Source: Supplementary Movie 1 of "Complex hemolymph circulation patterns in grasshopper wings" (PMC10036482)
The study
The authors inject fluorescent particles into the abdomen of live adult American bird grasshoppers (Schistocerca americana), restrain them with the wings spread between glass slides, and film and track hemolymph (insect blood) in the wings and body at rest.

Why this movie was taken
It shows regions near the wing base. Bright moving spots can be neutrally buoyant polystyrene particles (3 and 6 µm) carried as flow tracers; some particles become stuck on tissue. Hemocytes (blood cells) are also present; the cluster of grey circles at lower left is a drawn symbol for them. Left panel: forewing leading edge, costa vein marked, body to the right, wing tip to the left; recorded at 20 fps, 593 frames, 0.80 µm per pixel, scale bar 200 µm. Right panel: hindwing leading edge (orange outline; costa, subcosta and radius labelled) and forewing trailing edge (green outline), body to the left, tip to the right; 49 fps, 497 frames, 2.88 µm per pixel, scale bar 400 µm. Stated playback is 30 fps, so the panels run at different speeds relative to real time. Wing cartoons show the filmed areas.

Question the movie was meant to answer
How do particles and hemocytes move near the wing base, in which direction, and does the movement differ between the regions shown?

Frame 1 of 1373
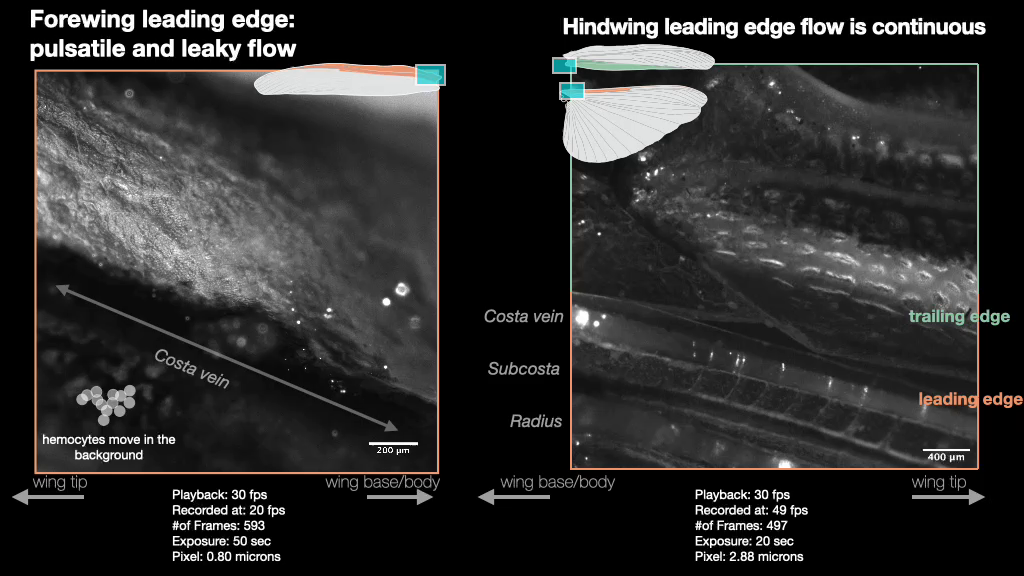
A living grasshopper wing is supplied by an open circulation: hemolymph leaves the body cavity, runs through tubular veins that also house tracheae and nerves, and returns to the thorax. In insects generally, it enters mainly along the leading edge and drains along the trailing edge, driven by the dorsal heart, by thoracic wing hearts that draw it out of the wings, and by abdominal and breathing movements. This flow keeps the cuticle hydrated and serves the wing's sensory neurons and other living cells. The wing base is the gateway, and the injected particles test how hemolymph passes through it: in which direction, whether steadily or in pulses, and whether it stays within the veins.

Tracers injected in the abdomen have already reached the wing bases. In the forewing, sharp points are scattered along the border between the costa and the textured tissue beside it, some within that tissue, which would fit hemolymph spreading beyond a single tube. Faint round bodies in the costal region are probably hemocytes or out-of-focus particles. In the hindwing, particles are strung along a leading-edge vein, with a bright clump near the body that may be stuck. One frame cannot separate moving from trapped particles, so direction and rhythm remain open.

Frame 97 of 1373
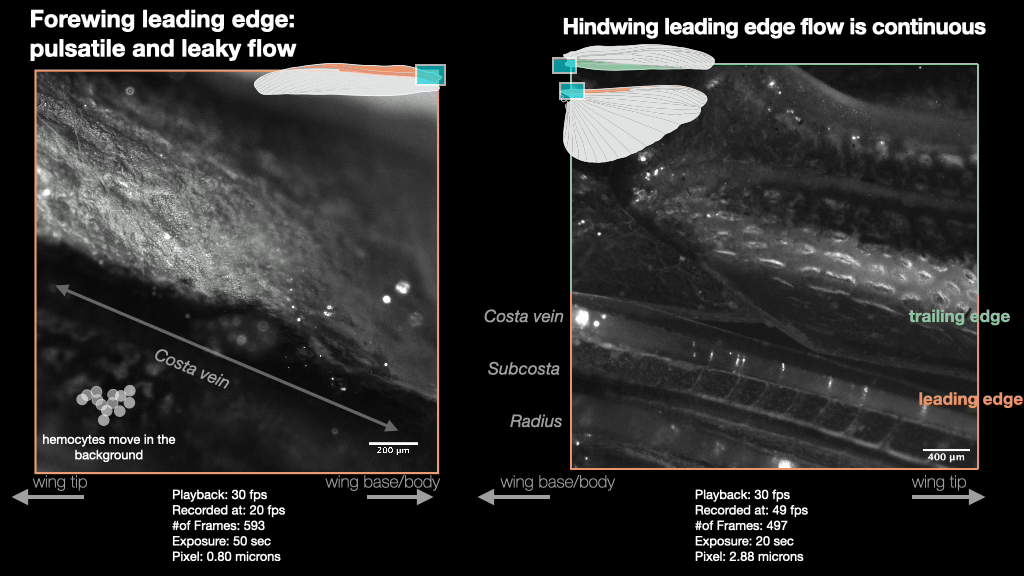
Hemolymph in the forewing base runs back toward the body and then returns toward the tip within about a second. The panel is a held image until about frame 61, so its early stillness says nothing about pulsing. Once it plays, streaks in the textured tissue beside the costa mark fast bodyward flow, and two bright bodies then come to rest closer to the body. After a pause of roughly 0.3 s both reverse. The smaller one streaks to the tipward limit of the view and stops there, while the brighter one covers about 300 µm tipward, slowing all the way. Two tracers turning together point to a change in the driving pressure, probably from body pumping, and not to a clump coming loose. Tracers travelling outside the marked costa support leaky flow through tissue spaces.

The points along the costa border and the large pair nearer the body stay put, so most are probably stuck. The faint round bodies in the costal region barely move either, making trapped, out-of-focus particles likelier than drifting hemocytes.

The hindwing panel does not change at all, so it is also held and its flow is untested.

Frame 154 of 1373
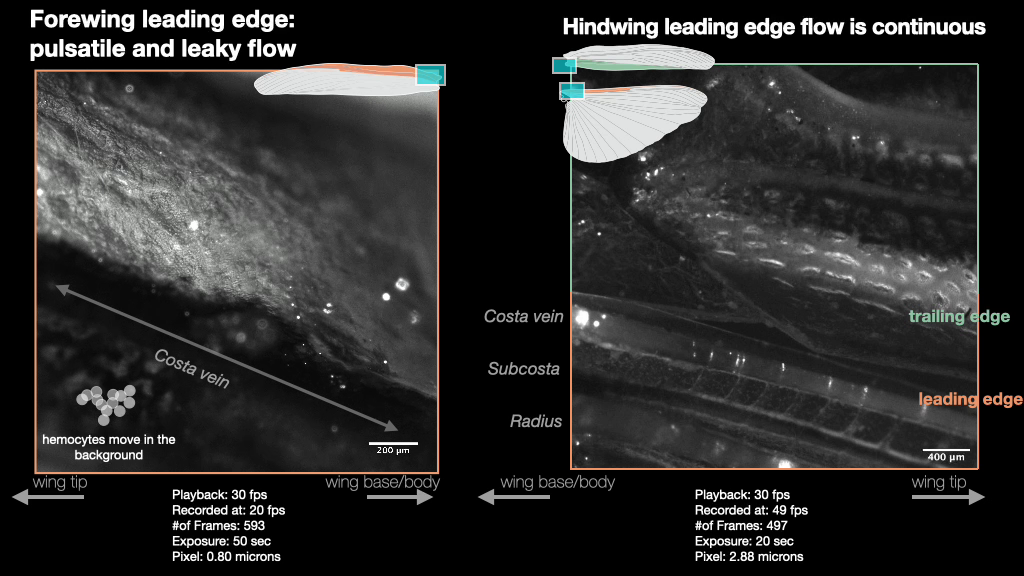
Hemolymph in the forewing base creeps outward, reverses sharply, and then rebounds and rests. The bright body beside the costa first edges about 50 µm toward the tip. It then runs roughly 450 µm toward the body in about 0.75 s, stretching into a streak and double shape on the way. After a brief halt it returns about 280 µm tipward in half a second and stays put. A second tracer appears in the tipward tissue during the backflow and is gone during the rebound, so the reversal reaches along the tissue.

The main event is therefore backflow toward the body, only partly undone by the outward push. A rise and fall of body pressure would do this, although suction from the body side could also pull the hemolymph back; snagging alone would not reverse two tracers. These bodies look much larger than single 3 or 6 µm particles, so they are probably aggregates or bright glare.

The costal round bodies and border particles remain fixed. The hindwing is still motionless, so its flow is not yet tested.

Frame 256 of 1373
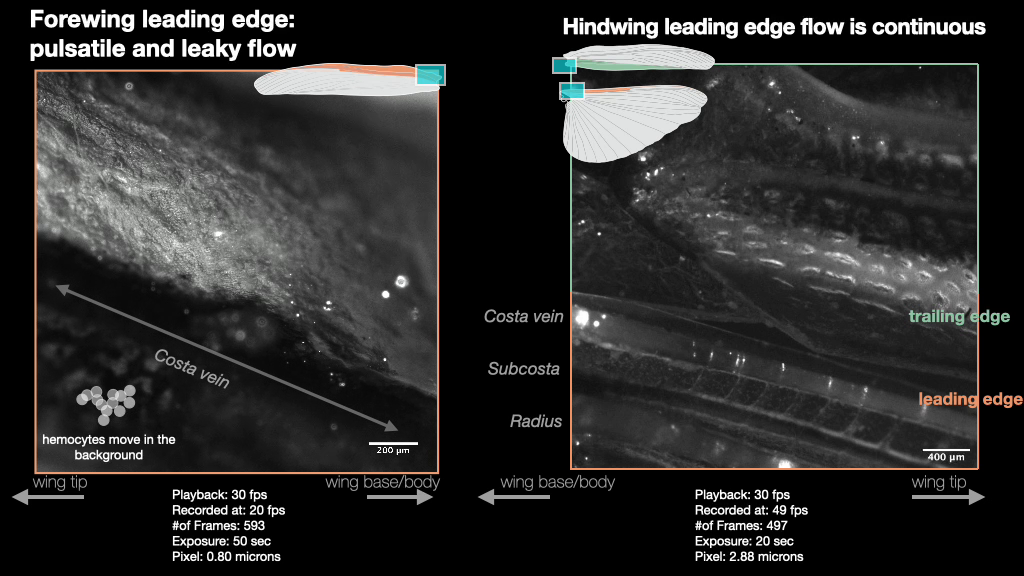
Hemolymph in the forewing base goes through another rest, backflow, rebound and rest. The bright clump beside the costa stays parked until about frame 175, then runs roughly 350 µm toward the body in about half a second. Smaller tracers streak bodyward along a winding path in the tipward tissue at the same time. After a short halt the clump returns about 250 µm tipward in 0.3 s, while the smaller tracers streak out toward the tip. It then holds its place, dimming slightly, for more than 2.5 s.

The clump leaves and stops in step with its neighbours, so falling drive explains its halts better than snagging. This backflow begins about 3 s after the last one, a rhythm that pumping or breathing movements in the body could set. The rebound again falls short, leaving the clump roughly 100 µm closer to the body than at its previous rest, so this stroke gives no outward transport of the clump.

The border particles and round bodies in the costal region stay fixed, so hemocyte drift is still not evident. The hindwing remains motionless and gives no test of its flow.

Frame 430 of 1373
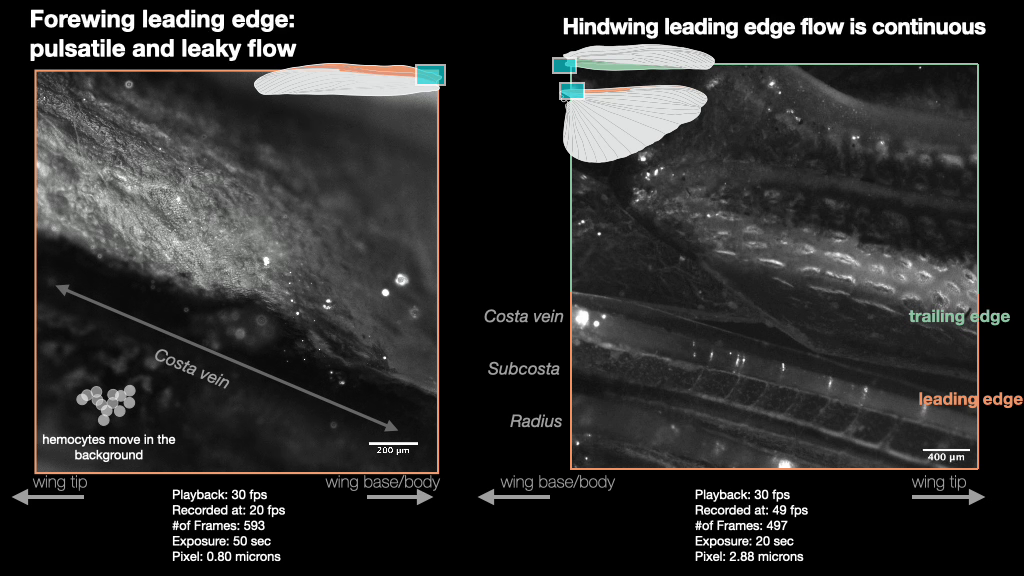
Hemolymph in the forewing base now reverses three times, and the main clump ends nearer the body than it began. After more than 3 s of rest it runs about 370 µm bodyward, then returns steadily over roughly 2 s. A second backflow carries it about 400 µm, but it recovers only about 120 µm before waiting again. A third, smaller backflow is followed by a modest outward return. If it is the same clump throughout, it finishes about 200 µm bodyward of its start. The backflows begin 2.5 to 3 s apart, so the flow looks rhythmic, though the strokes are unequal.

Other tracers do not share this net shift. Several run outward to the tipward limit between backflows, and others streak in from that limit as each backflow begins. Bodies newly seen in this tissue can therefore come from the tip side as well as from the body, and net direction is not settled. One small tracer also settles well away from the costa, as expected if hemolymph seeps through connected spaces off the main route.

Border particles and the costal round bodies stay fixed. The hindwing is still motionless, probably because its recording has not started.

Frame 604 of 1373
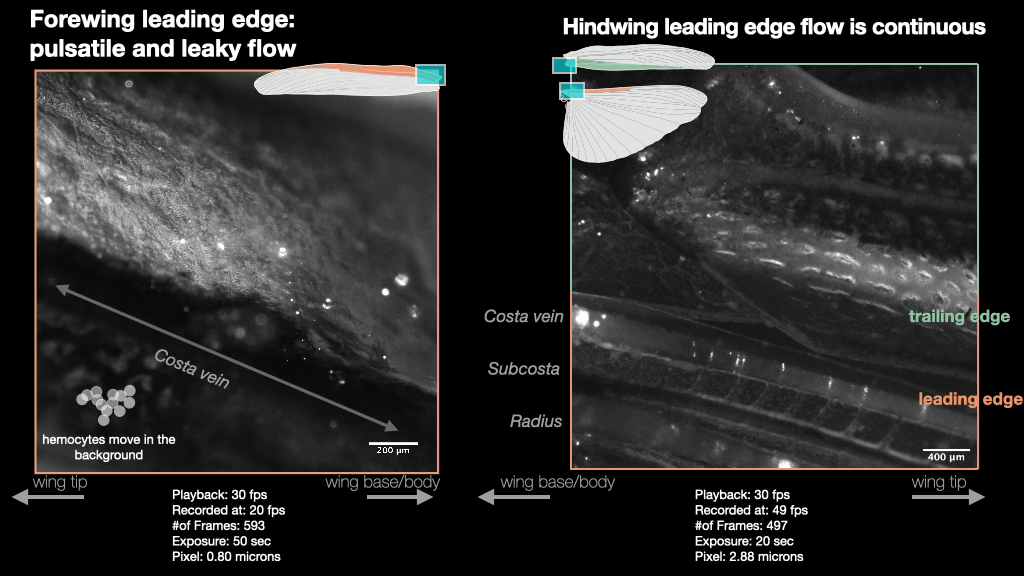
Hemolymph in the forewing base makes three more backflows, the last very fast, separated by slower outward phases. During the outward phases several tracers move tipward together, and two follow each other along the winding route to the tipward limit at about 0.5 mm/s. Backflow then sends tracers bodyward as wavy streaks up to about 270 µm long. At 20 fps an exposure can last at most 50 ms (the "50 sec" label must mean 50 ms), so those bodies travelled at about 5 mm/s. The outward rebound that follows is again slower and soon fades, with some bodies already parked while another still creeps.

Quick backflow and slower return are what a sharp drop in body-side pressure, then gradual refilling, would produce, though suction by thoracic pumps could add to it. The tissue does not behave like one smooth tube: neighbouring streaks bend and point different ways, and a nearby parked body stays round when a streak passes. Connected, winding spaces with unequal resistance would produce this.

Tracers leave and enter at the tipward limit within the same interval, so net transport remains open. Border particles, costal round bodies and the whole hindwing remain still, leaving hemocyte drift and hindwing flow untested.

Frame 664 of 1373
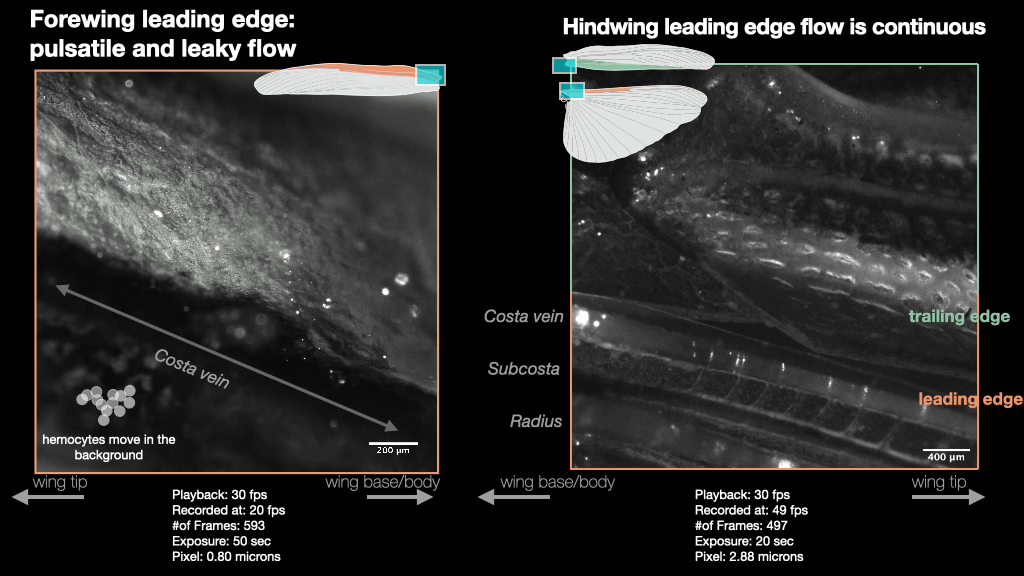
Hemolymph in the forewing base creeps outward, sloshes toward the body and then surges back toward the tip. One bright tracer first glides about 400 µm tipward in just under a second while two others stay parked. All three then streak or stretch, and the trio lies roughly 270 to 480 µm closer to the body. On the rebound it moves tipward: the leading body covers about 250 µm and then 160 µm more, the bodyward one about 165 µm and then only 40 µm, and the third stops after about 150 µm. Shared direction with unequal travel fits one pressure change, probably from body pumping, acting through spaces of differing resistance. A fourth tracer at the tipward limit hardly moves through the backflow, so that pocket is nearly cut off from it.

The leading and bodyward tracers end close to where the backflow found them, so the hemolymph mostly oscillates. This stroke gives little net transport either way.

The border particles, costal round bodies and hindwing remain still.

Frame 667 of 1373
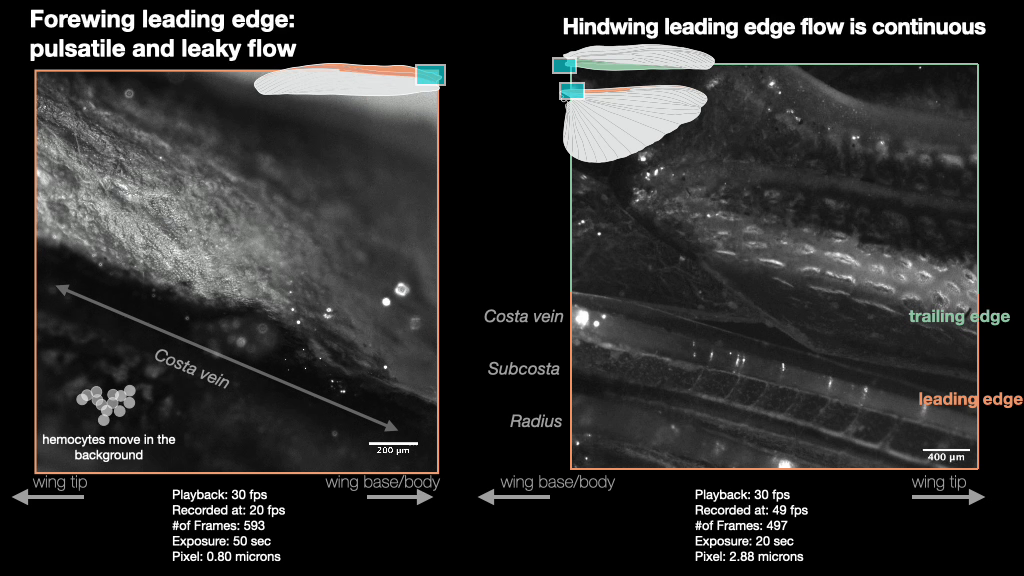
The forewing gives no new evidence about hemolymph flow here, because its recording has probably ended and returned to its start. All three mobile tracer bodies vanish from the tissue beside the costa within two or three frames. At the same moment the stuck particles, the pair nearer the body and the costal round bodies jump together by roughly 40 µm across the wing. A strong surge could clear the tracers, and a wing twitch could shift the tissue, but both at once, just when a 593-frame clip would run out, makes a restart likelier. I would not read this as hemolymph flushing particles away.

If it is a restart, the wing had drifted about 40 µm while filming, so small tracer shifts deserve less weight; the surges of hundreds of micrometres still stand as pulsatile flow. Net direction remains unsettled.

The hindwing particles are still motionless, so its flow remains untested.

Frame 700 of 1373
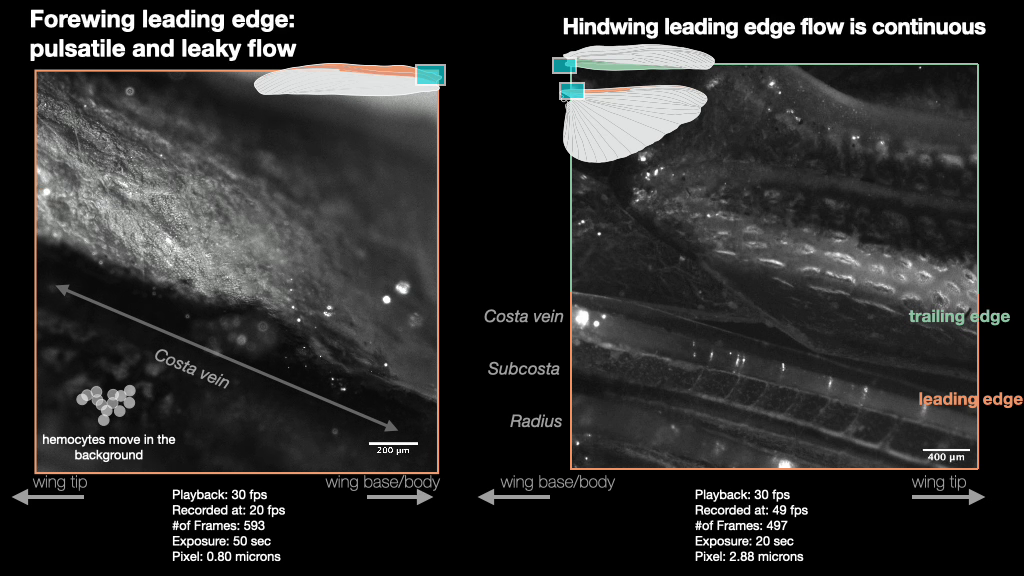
Hemolymph in the forewing base apparently runs back toward the body, rests, then pushes toward the tip again. The tissue beside the costa starts clear of mobile tracers, then two streaks appear in its tipward part. A similar pair of compact bodies next lies roughly 300 µm bodyward. If they are the same tracers, they covered that distance in about a quarter second, so backflow exceeded 1 mm/s. The pair then barely moves. On the outward push, both streak: the brighter body advances about 250 µm tipward in successive steps of 80 to 100 µm, while its companion runs on to the tipward limit of the view and parks there. Rising and falling body pressure would probably produce this to-and-fro movement through connected tissue spaces.

The same sequence followed the first held image, so after the restart this repeats the recording's opening and adds no independent pulse.

Particles along the costa border and the round costal bodies hold their places, as do the hindwing tracers, so hemocyte drift and hindwing flow remain untested.

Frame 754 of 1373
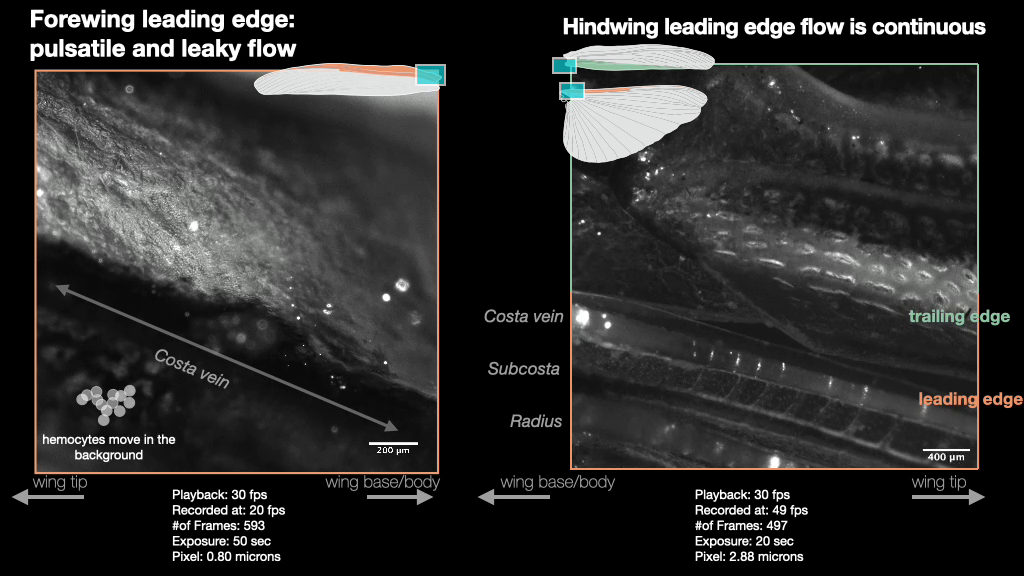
Hemolymph in the forewing base creeps, reverses sharply, then rebounds and rests. A tracer body beside the costa first edges a few tens of micrometres tipward. It then runs about 240 µm bodyward and roughly 140 to 200 µm further still, before returning about 240 to 280 µm tipward and stopping with a dimmer companion. The stroke is probably driven by changing body pressure and is incomplete, since the body ends about 150 µm closer to the base than it began. After the restart this repeats the opening, so I do not count it as a new pulse. Wavy streaks about 160 µm long mark closely similar tipward paths at two moments, one as the flow runs in and one as it runs out, so there is a preferred winding route.

The hindwing recording starts at about frame 725, and hemolymph in its costa vein at once moves toward the wing tip. A bright clump midway along the vein travels about 130 µm tipward in half a second of recorded time, speeding up as it goes, and a tracer nearer the body advances with it. Other bright points in the same vein stay fixed and are stuck. Outward flow along a leading-edge vein is the expected supply to the wing.

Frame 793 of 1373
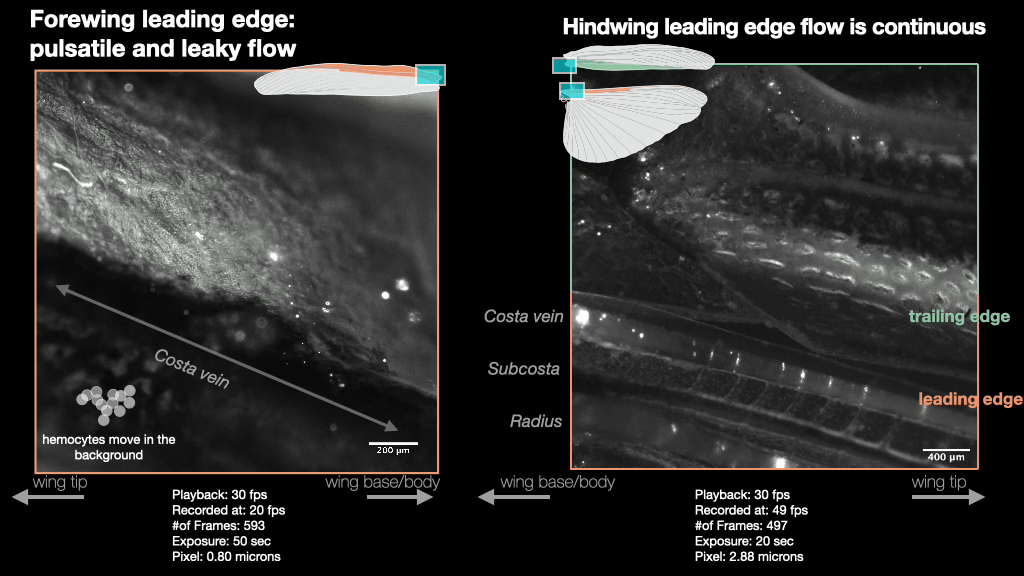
Hemolymph in the forewing base rests, then flows back toward the body. The bright tracer clump beside the costa holds still for much of the interval, stretches into a streak, and then lies about 250 µm bodyward. It next gains only about 60 µm, so this backflow is fading locally. Meanwhile a tracer at the tipward limit enters along the winding route, ending as a wavy streak roughly 170 µm long. Fast flow there beside near-arrest closer to the body suggests connected spaces of unequal resistance, or a lag in the pulse. Falling body pressure or wing-heart suction could draw it back; these views cannot separate them.

Hemolymph in the hindwing costa surges toward the wing tip. The bright clump covers about 330 µm in 0.6 s, peaking near 0.6 mm/s, and new tracers enter from the body end and overtake the stuck points. The surge then drops away within a fraction of a second, but the tracers keep going outward. Near the wing hinge, a tracer coming from the forewing's trailing edge crosses toward the body, quickly at first and then slowly. That is the return path: fluid enters along the leading edge while fluid from the trailing edge drains into the thorax. The costal round bodies stay put.

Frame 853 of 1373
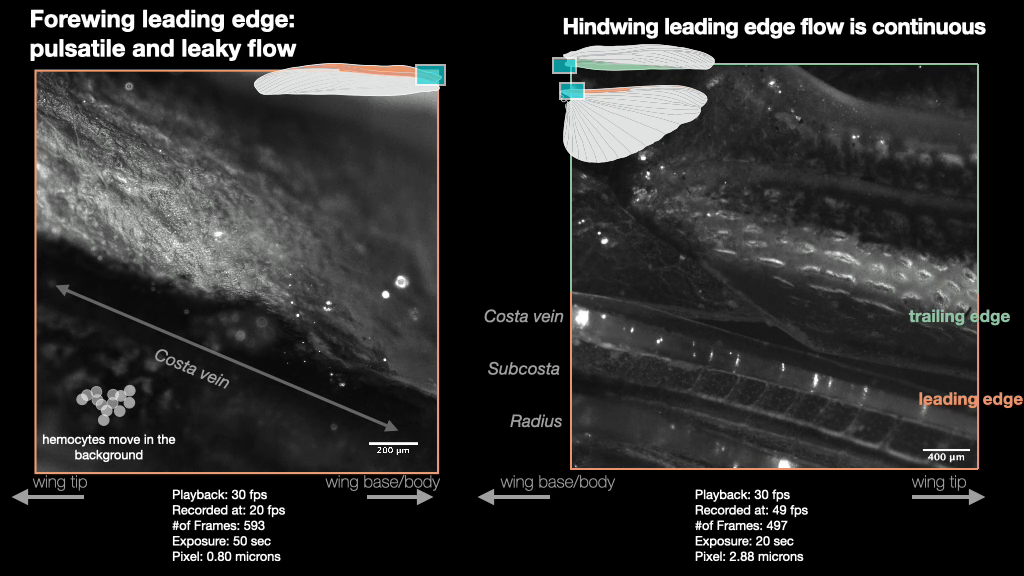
Hemolymph in the forewing base ends its backflow, rebounds toward the tip and then stops. The brighter tracer in the tissue beside the costa first shifts about 40 to 60 µm tipward, stretching along its path, then goes roughly 190 µm further. The smaller tracers streak outward along the winding route and leave the view at the tipward limit. The brighter body then stays put for about 40 frames, or 2 s of recorded time. Tracers in separate places stop or leave in the same phase, so the arrest fits a pause between body-driven pressure changes better than snagging.

Hemolymph in the hindwing costa keeps moving toward the tip without stopping or reversing, at about 0.1 mm/s and slowing. That is the continuous one-way flow expected of an open tube with a lasting pressure difference. At the hinge, return flow toward the body comes in bursts: a slow tracer is suddenly swept away near frame 835, and a streaked one rushes in just after and then slows. Supply through the costa is therefore steadier than drainage at the hinge, where suction by a thoracic wing heart is a likely cause (wing hearts are known to aspirate hemolymph from adult wings, PMC10113369).

The costal round bodies again show no drift.

